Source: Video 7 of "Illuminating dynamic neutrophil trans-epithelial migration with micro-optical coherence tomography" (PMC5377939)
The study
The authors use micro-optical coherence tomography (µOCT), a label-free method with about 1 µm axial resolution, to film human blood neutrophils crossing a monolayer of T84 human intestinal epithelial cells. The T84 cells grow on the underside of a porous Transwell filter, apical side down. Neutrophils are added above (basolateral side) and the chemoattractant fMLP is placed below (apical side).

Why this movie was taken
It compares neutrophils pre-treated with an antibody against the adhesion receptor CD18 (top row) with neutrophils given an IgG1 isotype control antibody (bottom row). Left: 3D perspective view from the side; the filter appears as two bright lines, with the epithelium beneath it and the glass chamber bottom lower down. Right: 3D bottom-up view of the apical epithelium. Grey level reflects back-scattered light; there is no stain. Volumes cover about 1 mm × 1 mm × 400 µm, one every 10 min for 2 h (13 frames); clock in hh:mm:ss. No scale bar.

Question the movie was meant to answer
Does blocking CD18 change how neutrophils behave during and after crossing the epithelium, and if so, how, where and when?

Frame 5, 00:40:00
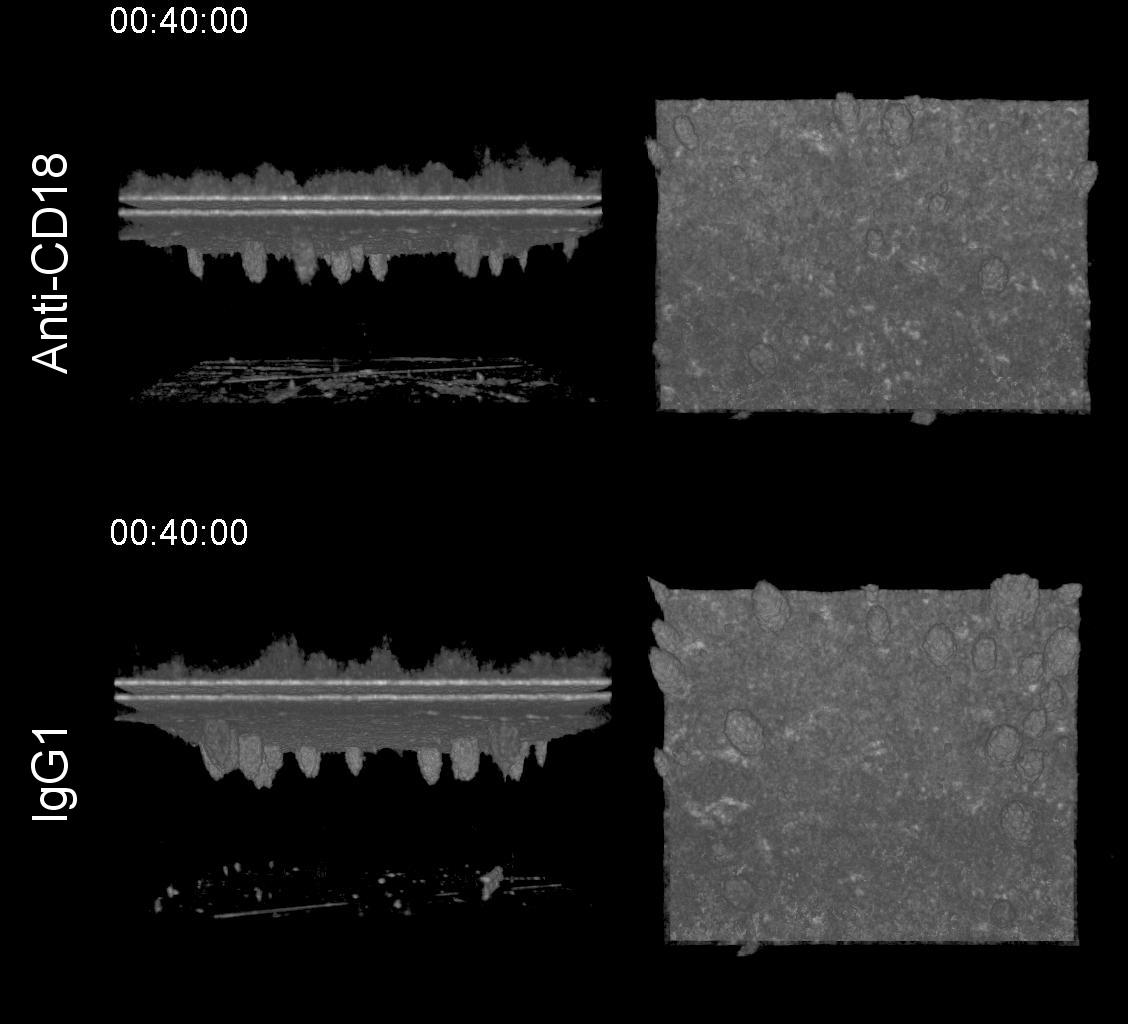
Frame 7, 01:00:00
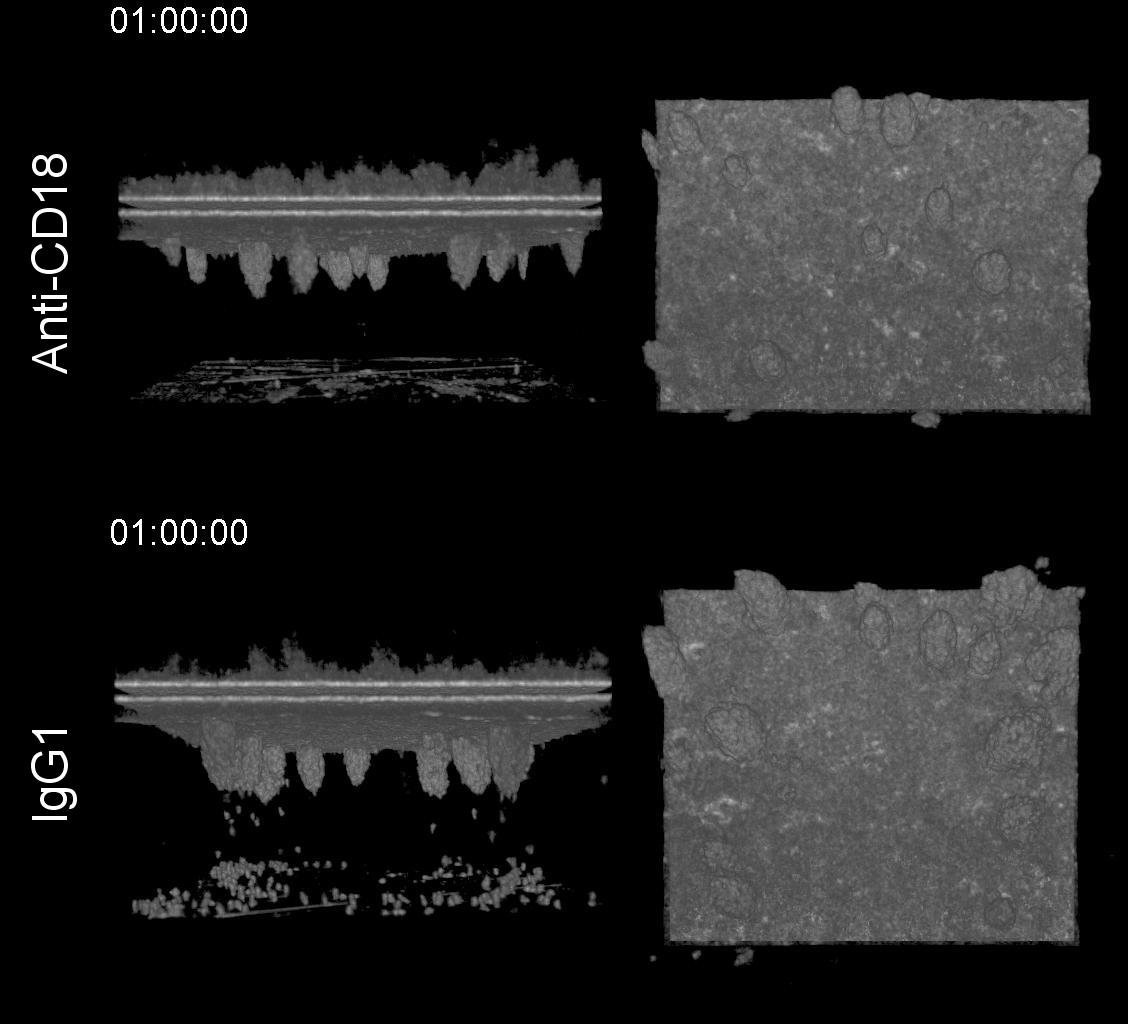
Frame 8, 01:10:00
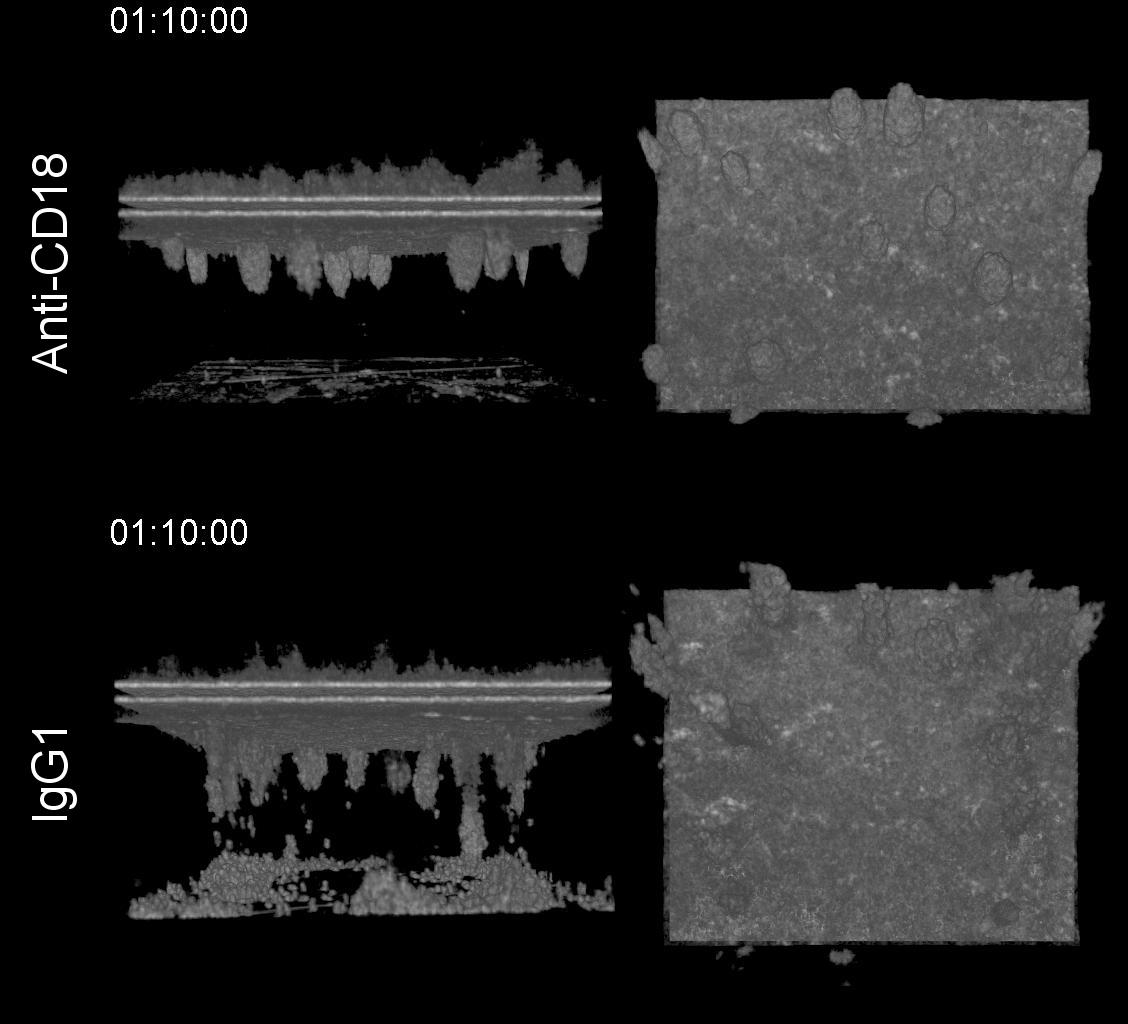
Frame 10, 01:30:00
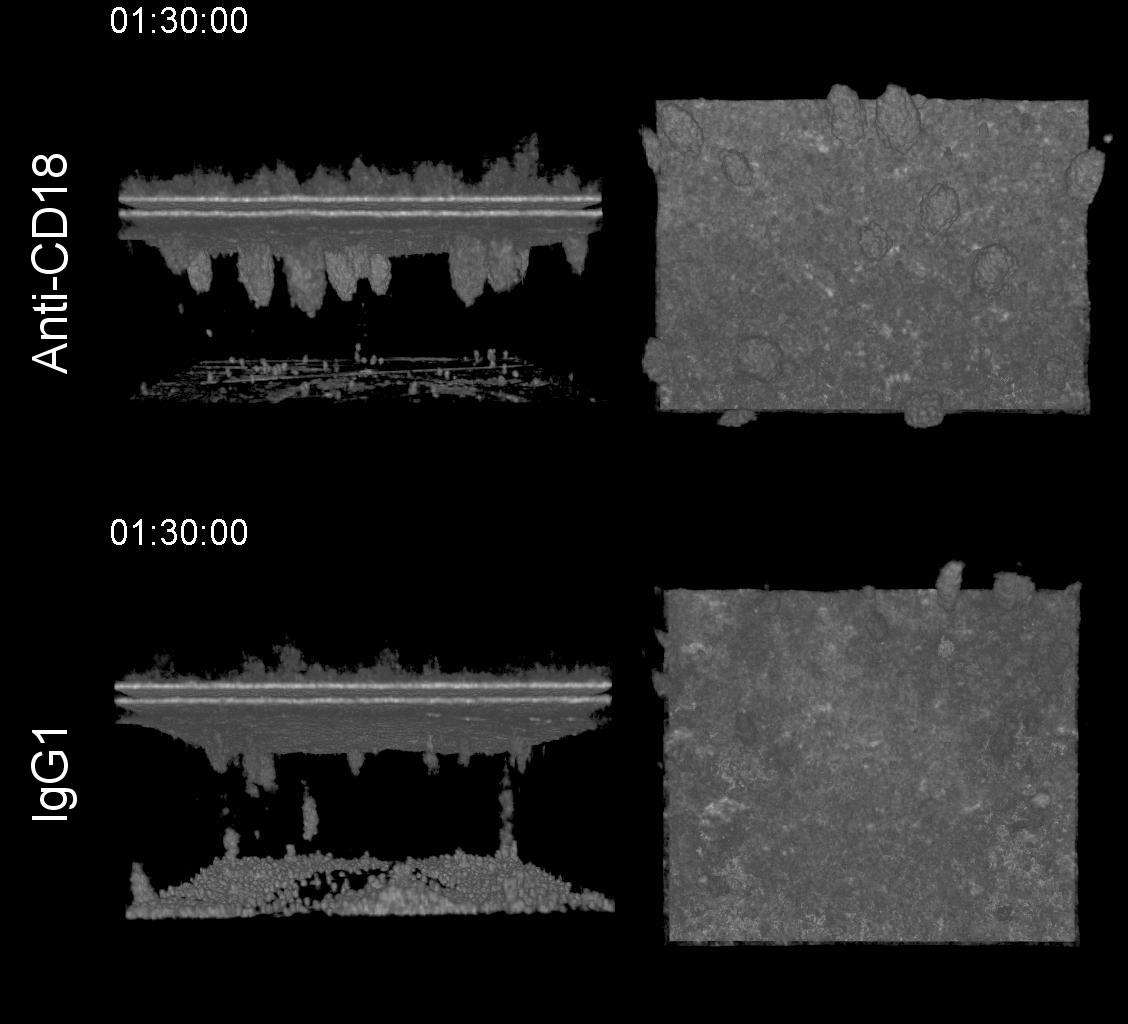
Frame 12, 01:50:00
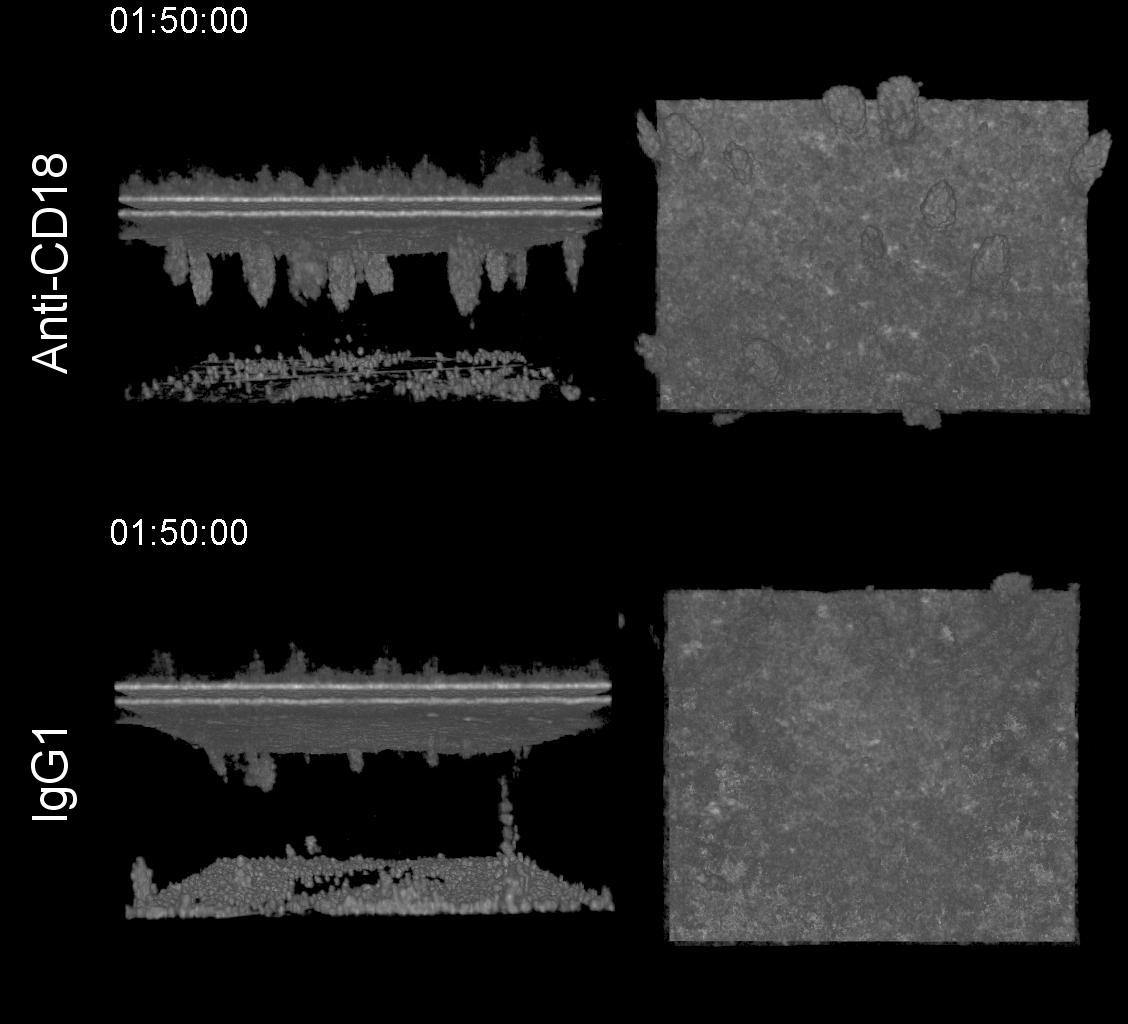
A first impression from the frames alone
Control clusters of very different sizes let go in the same 20-30 minutes. Seen: nearly all control clusters are attached at 01:00. By 01:10 wide and narrow clusters alike are ragged or shedding, and by 01:30 most are stubs. Known: fMLP flattens with time, and neutrophils can relay LTB4, shed receptors and secrete proteases. Inference: a pure weight threshold should stagger release by size, so this near-synchrony suggests a shared trigger. Candidates are loss of the gradient, a secreted signal or protease that cleaves apical ligands, a common age of the clusters, or a disturbance of the well. If the trigger acts through CD18, its delay in the blocked well would follow. A few small control clusters do persist, so the trigger is not absolute.

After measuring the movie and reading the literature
Control neutrophil clusters fall apart almost together
In one control well, seven of eight groups of hanging white blood cells lost half their bulk within about 20 minutes of each other, unrelated to size, but they had also formed within about 10 minutes of each other, so a shared trigger is possible but not shown.

Neutrophils that cross a gut epithelium first hang from its far side in clusters, then drop off. The first reader saw control clusters of all sizes let go within 20-30 minutes and suspected a shared trigger.

What could be tested first: if a trigger fires, release should be tighter than formation. It is not. Seven groups appear at 16-28 minutes (SD 4.1) and halve at 77-105 (SD 6.9-10.6), at six of six analysis settings. Replicate wells, faster imaging and chemical tests are not available, so the cause is untested.

The observation itself holds, for one well. Cells on the glass rise mainly between 50 and 80 minutes, and attached material falls to 54% of its 60-minute value by 90. Seven of eight side-view groups peak at 60-70 minutes; the smallest goes earlier, and the largest loses half only briefly and ends at 59%. From below, 12 of 14 clusters are ragged or gone at 70 minutes. Size does not predict release (rho 0.00-0.25, n=7), so weight alone is unlikely. The filter does not jump, but a loose piece of debris tilts at 50 minutes, so a disturbance is not excluded.

The simplest reading is clusters of the same age emptying as supply fades. The neutrophil layer above the control filter halves by 70 minutes while that above the blocked well stays flat; that this starves the clusters is inference. Against it, later-formed clusters did not release later (rho -0.21 to 0.07), which a common clock would explain equally well. With formation this narrow, seven groups cannot separate the two. A fading gradient, a secreted mediator or ligand cleavage all remain open.

None of three other movies shows a well-wide collapse, but none matches the condition: room temperature, 2D, or CD18 blocked. In the untreated 2D movie two of seven groups do drop together at about 90 minutes while a third grows.

The paper already reports the timing by well: detachment from 40 minutes, a plateau near 70 and 'uniform detachment', averaged over six wells. Its figure of this well skips 70 and 80 minutes. It does not compare clusters. A sister paper describes clusters shedding single neutrophils. What is added is small: in one well, release is not ordered by size. The useful next step is to ask, in the six raw control wells, whether release is tighter than formation.

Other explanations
1. Well-wide trigger (fading fMLP gradient, LTB4, receptor desensitisation, protease cutting apical ligands), about 30%. For: timing unrelated to size or onset in 7 groups; a simulated common clock fits rho near 0. Against: release no tighter than onset; shedding builds from 40-50 min; 1 of 8 groups goes early and 1 of 8 largely persists; no chemical readout.
2. Weight threshold as sole cause, about 5%. For: stretched columns; at 60 min the falling cells lie mostly under the wide groups (x 220-300, 420-540); the largest blocked cluster stretched and fell from 2649 to 1445 px. Against: release unrelated to area (rho 0.00-0.25); small ones often gone by 70 min; 11 of 11 blocked clusters keep over half of their peak at 120 min, 3 of them at 1600 px or more, where control clusters of 736-1436 px let go. CD18 differs between the wells and area is not weight, so this comparison is indirect.
3. Mechanical disturbance, about 15%. For: debris tilts at 50 min, just before the burst. Against: no filter jump; shedding spans several volumes; the six-well mean shows the same period. Arriving neutrophils could move the debris. Fluid flow itself was not measured.
4. Rendering artefact, under 5%: two views agree and deposit rises as clusters shrink; halving times change little at thresholds 35-50 except one group (90 to 105 min).

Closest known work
Nearest, opened: PMC5377939 (source). Same: this well and the timing of detachment, as a mean of six wells. Left as new: release not ordered by size across 7 groups in one well.
PMC5557980 (same laboratory, airway cells, µOCT; passages read): apical clusters shed individual neutrophils, more readily toward fMLP than toward Pseudomonas. No between-cluster timing in those passages.
PMC10077474 (T84, CD11b/CD18, sialic acid; passages read): endpoint migration; cites Brazil 2010/2013 on CD44/CD44v6 in luminal detachment (not opened).
Abstracts only, not opened: PMC5557605 (LTB4 secondary gradient; recruitment), PMC7911467 (ADAM10 cuts ICAM-1 on endothelium), PMC7372224 (neutrophil swarms; assembly).
My searches found no paper comparing release times of individual apical clusters; they reach only openly licensed papers.

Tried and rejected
Weight threshold as sole cause (no size order). Sample jump (smooth filter registration). Excess synchrony over onset (not found at 6 of 6 settings). A repeat of the collapse in Videos 4, 5 and 6 (0 of 3, conditions differ). Corrected from the first version: onset SD is 4.1 min when interpolated, not 6.9; an eighth, early group was left out; the distance of tips from the glass was overstated; the Fig. 6D ratio at 40 min is about 0.75, not 0.9; and the 50 min mid-air signal is partly debris. Glass area after 80 min is saturated and not used for rates. All correlations are uncorrected and low-powered.

